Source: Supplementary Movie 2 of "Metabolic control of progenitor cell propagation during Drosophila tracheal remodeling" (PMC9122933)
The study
The authors examine the tracheal (airway) system of Drosophila as the larva becomes a pupa, when part of the larval trachea is replaced. They study clusters of adult progenitor cells (tracheoblasts) associated with tracheal segments Tr4 and Tr5, and test what insulin and Hippo/Yorkie signalling do in them.

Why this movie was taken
It follows the cell-cycle state of the progenitors in a living animal, alongside EdU labelling of dissected samples. Genotype: btl-Gal4/+; P[B123]-RFP-moe/UAS-S/G2/M-Green. Red is RFP-moesin, which labels the tracheal progenitors. Green is a Fucci-type indicator, expressed in the trachea through btl-Gal4, that marks cells in S/G2 and M phases. The grey background appears to be transmitted light. The paper's live-imaging method uses white pupae (0 h after puparium formation) imaged through the cuticle with a dorsal trunk, the main tracheal tube, facing up; the movie's own description does not state the stage. Single panel, 31 frames, clock 00:00 to 05:00 (5 h, so about 10 min per frame). Scale bar 100 µm.

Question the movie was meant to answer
Which tracheal progenitors are in the S/G2/M phases of the cell cycle, where are they, and does this change over time?

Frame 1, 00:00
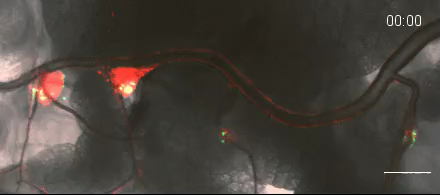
The tracheal system is a branched network of air-filled epithelial tubes, with the dorsal trunk as its main airway and side branches carrying gas to the tissues. Most larval tracheal cells are large, differentiated and known to grow by endoreplication. Small progenitors are set aside in the spiracular branches of segments Tr4 to Tr9, but in other work only those of Tr4 and Tr5 proliferate, starting in the third larval instar (PMC7050688). At pupariation they leave the branches and move posteriorly along the trunk (PMC12148326), to rebuild airway as the posterior larval trachea is lost. Insulin and Hippo/Yorkie signalling are plausible links between hormonal or nutritional state and this growth.

Two large RFP-moesin-labelled clusters, probably Tr4 and Tr5, sit where side branches meet the trunk. One already tapers along the trunk, perhaps an early stage of spreading. Cycling appears uneven: the S/G2/M indicator is concentrated toward the end of this cluster away from the trunk, and at the branch-side base and margin of the other. Two much smaller groups on other branches, probably more posterior progenitors, also carry it, whereas the trunk wall shows little.

The indicator cannot separate S phase from a G2 pause or mitosis, so this frame does not prove division. Unmarked progenitors may be in G1, but weak btl-driven expression or very bright RFP could also hide signal. The movie will test whether the pattern changes as remodeling proceeds.

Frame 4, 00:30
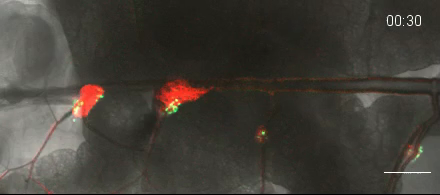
The animal mechanically rearranges its airway here, while the progenitors largely keep their cell-cycle pattern. The dorsal trunk loses its S-shaped bend within about 20 minutes and becomes straight. By 00:30 both large clusters have shifted along the body, carrying their side branches with them. Because trunk, branches and neighbouring tissue also move, though by unequal amounts, body-wall muscle contraction and internal tissue movement are more likely causes than progenitor migration. The trunk's springy, cuticle-lined wall probably helps it straighten once slack is removed. The tapered cluster's tip reaches about as far from its own body as before, so there is no clear spreading yet.

S/G2/M-marked cells remain at that cluster's branch-side end, at the other cluster's base and margin, and in both small groups. They separate more clearly from the RFP-moesin mass, but tilt or focus could explain this, so it is not evidence of more cycling. The lasting regional pattern fits slow cycling or G2 pausing; 30 minutes cannot distinguish them.

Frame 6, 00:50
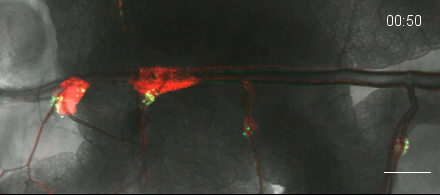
The tapered cluster's progenitors may be starting to extend along the dorsal trunk. Their tip is now roughly 20 to 30 µm farther from the S/G2/M-marked cells at the cluster's base and correspondingly closer to the next branch, while trunk spacing elsewhere hardly changes. The advance is small but appears in both steps, so it is suggestive, though not yet proof of crawling.

The cluster also looks broader by 00:50, with a straight edge along the far trunk wall and thinner gaps in its RFP-moesin. This probably shows cells draped over the tube. Because it appears abruptly as the whole airway shifts again, trunk rotation or a focus change explains it better than rapid spreading.

S/G2/M-marked cells stay at the base, not in the advancing tip, as if extension does not require cycling there, although bright RFP could mask weak signal. Both smaller groups keep marked cells; one dims at 00:40 and recovers, too briefly to read as cell-cycle exit and re-entry.

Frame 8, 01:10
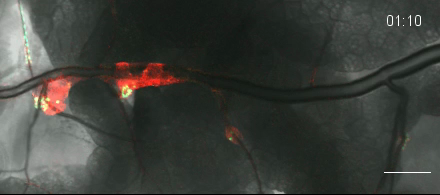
The tapered cluster's progenitors probably continue to spread along the dorsal trunk. Their tip gains only about 10 to 15 µm on the S/G2/M-marked base, nearly all of it in the last step, but it does so as the trunk buckles and the distance from base to next branch shortens. Simple stretching by the airway would not do that. By 01:10 two RFP-moesin-rich lobes reach across to the far trunk wall with an open gap between them, supporting the earlier idea of cells draped over the tube, perhaps beginning to wrap it.

The neighbouring cluster sends a thin posterior point along the trunk at 01:00 and a faint sheet by 01:10, possibly its own first outgrowth. In both clusters, marked cells remain mainly at the branch-side base, so the advance still shows no matching front of cycling.

Another sudden body movement probably brings into view a dorsal branch carrying a row of marked cells. The small groups' weaker signal coincides with this shift and is not evidence of cell-cycle exit.

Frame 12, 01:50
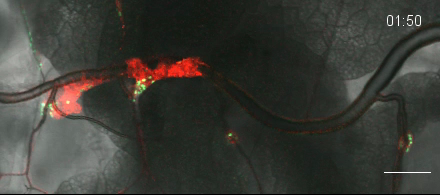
The tapered cluster's progenitors now broaden their front and push it farther along the dorsal trunk. By 01:50 the thin tip has become a broad, RFP-moesin-dense front across much of the trunk, as if following cells have caught up or the sheet has wrapped farther, though a turning trunk could add to this. The tip-to-base distance shortens at 01:20, recovers by 01:30 and ends roughly 20 µm beyond its 01:10 value. The front also nears the next branch while that branch moves no farther from the base, so trunk stretch is an unlikely cause. The deepening trunk loop ahead of the cluster suggests body shortening and slack, which may carry it posteriorly.

The neighbouring cluster also appears to spread, its wedge reaching about 40 µm farther posteriorly relative to its branch. The abrupt last step, however, coincides with tissue movement.

S/G2/M-marked cells at the tapered cluster's base loosen from a compact clump into a strip along its margin, probably by rearrangement or tilt; individual divisions cannot be followed. One dim spot within the sheet, about 50 µm behind the front, may be a marked cell travelling with it. A few marked cells also line the neighbour's wedge, but neither leading edge is clearly marked. The most posterior group's signal recovers, supporting a focus effect earlier.

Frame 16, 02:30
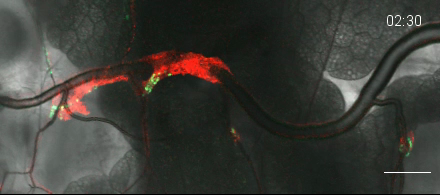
Both large progenitor clusters are now advancing posteriorly along the dorsal trunk. The neighbouring cluster's earlier jump, which I attributed partly to tissue movement, holds up. Its strand gains roughly 20 µm relative to its own branch, mostly by 02:10, then becomes a dense RFP-moesin band ending near the next branch. Meanwhile its off-trunk lobe shrinks and its notch deepens, as if the lobe is a reservoir feeding cells onto the trunk, although tilt could contribute.

The tapered cluster's front gains about 30 µm on its branch and S/G2/M-marked base, slowly until 02:20 and then by about half of that in the last ten minutes. The open gap in its sheet fills in, which fits cells spreading around and along the tube. The trunk is still shifting, so rates are approximate.

Marked cells remain at the bases and along the inner margins, not at the fronts. One isolated marked cell in the neighbour's lobe stays lit throughout without visibly dividing, consistent with a long S phase or G2. Extension over 40 minutes therefore probably relies more on movement and rearrangement than on local division.

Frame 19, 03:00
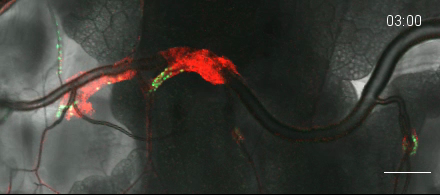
The tapered cluster now seems to be moving along the dorsal trunk as a body rather than only pushing out a front. Its RFP-moesin-rich trailing edge on the far trunk wall retreats about 30 µm posteriorly relative to its branch, mostly by 02:50, while the front gains under 10 µm and becomes denser. Rear cells are probably catching up, although trunk rotation could exaggerate this. S/G2/M-marked cells stretch from a clump into a file along the inner margin, perhaps being drawn from the base toward the trunk.

The neighbouring cluster's band merely keeps pace with its branch, and its lobe barely shrinks, so the reservoir idea gains no support. Several marked cells now line its inner margin, the farthest about 35 µm behind its end by 03:00, so progenitors in S/G2/M can be carried well onto the trunk. A thin RFP-moesin rim on the far trunk wall suggests wrapping.

The lobe's isolated marked cell fades after 02:40 while nearby cells stay bright; it may have completed mitosis and degraded the indicator, though a change of depth is possible. The dorsal branch's brightening row and the middle small group's dimming in both markers are probably focus effects.

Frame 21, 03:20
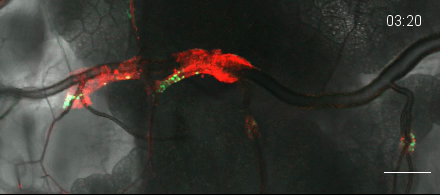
The tapered cluster's progenitors are now advancing along both sides of the dorsal trunk. By 03:10 the strand on the far wall has thickened and lengthened, and by 03:20 it ends in a point ahead of the near-wall lobe, with bare trunk between them. This fits cells moving over a tube rather than a swelling mass. The front gains roughly 15 to 20 µm on its base and the trailing edge follows about 10 µm, but the trunk loop also straightens, so some gain may be stretch or turning.

One S/G2/M-marked cell on the inner margin moves about 10 to 15 µm from the basal group, roughly keeping pace with the near-wall front. Another marked cell brightens on the neighbouring cluster's strand, about 30 µm behind its end. Cells in these phases can therefore travel with either sheet, although most remain basal.

The neighbouring cluster covers more of the trunk's width without clearly lengthening, while its off-trunk lobe shrinks. This modestly revives the reservoir idea, though tilt could contribute. The middle small group's RFP-moesin comes back more clearly than its S/G2/M signal, so its earlier dimming may not be focus alone. The dorsal branch's marked row fades as that branch shifts and blurs, supporting a focus effect.

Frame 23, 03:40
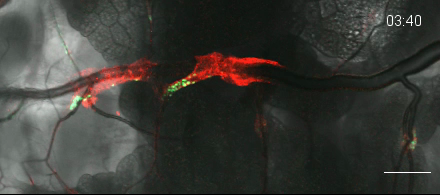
The tapered cluster's progenitors now make their clearest advance along the dorsal trunk, still in two strands. To 03:30 their far-wall trailing edge and their front move together, by roughly 15 to 20 µm, while the basal S/G2/M-marked cells barely shift. The front then surges, gaining about 40 µm on that base by 03:40 in all, and both strands pass the next branch. The trunk loop straightens in that last step, so turning or stretch may exaggerate the surge, but the base-to-posterior-branch spacing hardly changes. A narrow neck now joins the sheet to its base, as if cells leave faster than they are replaced.

S/G2/M-marked cells remain in that neck. The single margin cell travels with the sheet but dims by 03:40; mitotic exit or a change of depth could explain this. Neither of its strands shows a marked front, so movement still outpaces any visible local cycling. The neighbouring cluster still carries a marked cell about 40 µm behind its leading end.

That cluster gains about 15 µm as its off-trunk lobe shrinks again, strengthening the reservoir idea. The middle small group's indicator stays weak. The dorsal branch's marked cells reappear, further supporting a focus effect.

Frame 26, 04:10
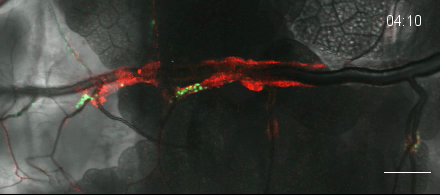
The tapered cluster's progenitors make their largest advance yet, spreading along the dorsal trunk as two narrow strands. Both fronts gain roughly 75 to 80 µm on the S/G2/M-marked base by 04:10. The far-wall strand advances at a fairly even pace, while the near-wall strand lags and then covers more than half of its gain in the last ten minutes. The base-to-posterior-branch spacing barely changes, so trunk stretch cannot explain this; active migration is likely.

The far-wall trailing edge follows briefly, then stops. RFP-moesin thins between the strands and tapers at the rear, so cells are probably redistributing and elongating the sheet. A dense near-wall knob stays beside the next branch while the strand ahead extends, perhaps a local pile-up.

S/G2/M-marked cells remain basal, with no marked front. The dim margin cell brightens again at 04:00 and drifts away from the base but lags the front, so a change of depth now explains its fading better than mitotic exit.

The neighbouring cluster gains no clear ground relative to its branch, showing that the two clusters advance unequally. Its marked cell nearest the leading end fades after 03:50, while another farther back stays lit.

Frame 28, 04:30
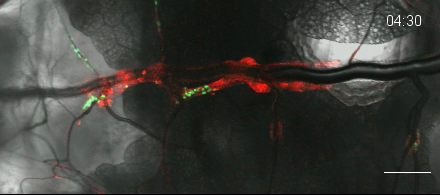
The tapered cluster's progenitors keep spreading posteriorly along the dorsal trunk, but more slowly. The near-wall front gains roughly 20 µm on the S/G2/M-marked base and the far-wall front only 10 to 15 µm, so the near-wall strand is catching up. The airway shortens between that base and the most posterior group, so stretch cannot explain the gain.

Behind the fronts, far-wall cells gather into a rounded bulge that shifts posteriorly with its trailing edge, so rear cells are following again. The near-wall knob stays beside the next branch, while RFP-moesin broadens beyond it; the junction may slow cells as they pass.

S/G2/M-marked cells remain basal, with neither front visibly marked. The dorsal branches' marked rows brighten as tissues shift, probably a focus effect. The neighbouring cluster mostly moves with its branch.

Beside the trunk ahead of the fronts, the probable fat body pulls away from a clear, fold-edged space. This could be tissue separation or the abdominal gas bubble known from prepupae.

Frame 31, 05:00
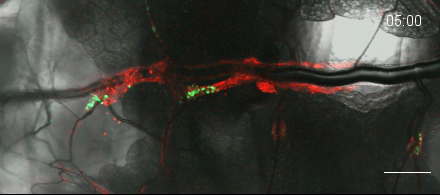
The tapered cluster's progenitors speed up again along the dorsal trunk, and both strands reach the next dorsal branch almost level. Measured from the S/G2/M-marked base, the near-wall front gains roughly 40 µm and the far-wall front about 25 µm, closing the earlier gap. The far-wall bulge flattens as the strand ahead becomes denser in RFP-moesin, probably because gathered cells feed forward. The near-wall knob still sits beside its branch, so some cells stay behind at that junction.

Neither front is visibly marked, and marked cells still fill the base. Over five hours, then, cycling or G2-paused cells mostly stay proximal while mainly unmarked cells migrate, though strong RFP could hide weak signal. The most posterior group's marked file becomes clearer while a dorsal branch's row fades, probably through focus.

Scattered RFP-bearing bodies near the neighbouring cluster may be shed fragments or haemocytes carrying debris. The clear space enlarges as the probable fat body recedes, consistent with, but not proving, a prepupal gas bubble.

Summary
The larva keeps small tracheal progenitors in reserve beside its large, endoreplicating airway cells; those of Tr4 and Tr5 multiply in the last larval instar (PMC7050688) and leave their niches at pupariation to rebuild the airway. Here the more posterior large cluster, probably Tr5, begins as a mass with a short taper (00:00). It drapes over the dorsal trunk by 01:10, shifts posteriorly as a sheet by 03:00, and advances along both trunk walls from 03:10. Its front gains roughly 270 µm on its base in five hours, about 60% of it after 03:00, and reaches the next dorsal branch at 05:00. Body movements bend and shift the airway but cannot explain this extension, so active migration is likely. The neighbouring cluster, probably Tr4, spreads less and its off-trunk lobe shrinks, as if feeding cells onto the trunk. Two smaller, more posterior groups stay on their branches. The movie shows no insulin or Hippo/Yorkie activity, so it cannot say what drives the advance.

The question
The movie answers partly. S/G2/M-marked progenitors lie mainly at the branch-side bases of both large clusters, in small posterior groups and in dorsal-branch rows. The leading edges are not clearly marked (03:00, 03:40, 05:00), but a few marked cells do travel: one along the advancing cluster's inner margin, and one on the neighbour's strand 30 to 40 µm behind its end (03:00 to 03:50). The proximal bias lasts five hours, although the advancing cluster's marked base spreads from a clump (00:00, 01:10) into a longer file (03:00 onward). Its marked area shows no steady rise after 00:20, so the file need not mean more cycling cells. The middle small group is clearly marked in most frames until 02:30, then stays weak to 05:00 although its RFP-moesin returns, so some cell-cycle exit is possible there. Divisions are not resolved, S phase and G2 are indistinguishable, and weak signal could be missed.

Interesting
The advancing cluster's base becomes rich in S/G2/M marker but poor in RFP-moesin, while migrating cells show the reverse (03:40, 05:00). In larvae, an intermediate zone of the branch divides most; its daughters move toward the trunk, stop dividing and replicate once more (PMC7050688). The marked base may be the remnant of that zone and the leaders its daughters. The pattern is fairly certain, its meaning not. Lineage tracing, with EdU, phospho-histone H3 and DNA content, would test it.

Progenitors advance along both trunk walls, and some remain as a knob beside a branch (05:00). The junction may slow them, or hold a local cue. FGF from degenerating branches is linked to their movement in other work (PMC12148326), and the study describes migration as abolished by dominant-negative FGF receptor. I am moderately sure of the retention. Two strands also flank the trunk in the study's control movies, but a thin sleeve seen edge-on could look similar. Optical cross-sections and local FGF perturbation would help.

The two large clusters advance unequally: the posterior one gains most after 03:00 while its neighbour largely keeps pace with its branch. The posterior cluster also reaches farther in the study's control movies, so this is not peculiar to one animal. They may differ in guidance, substrate or timing; swapping local signals would test it.

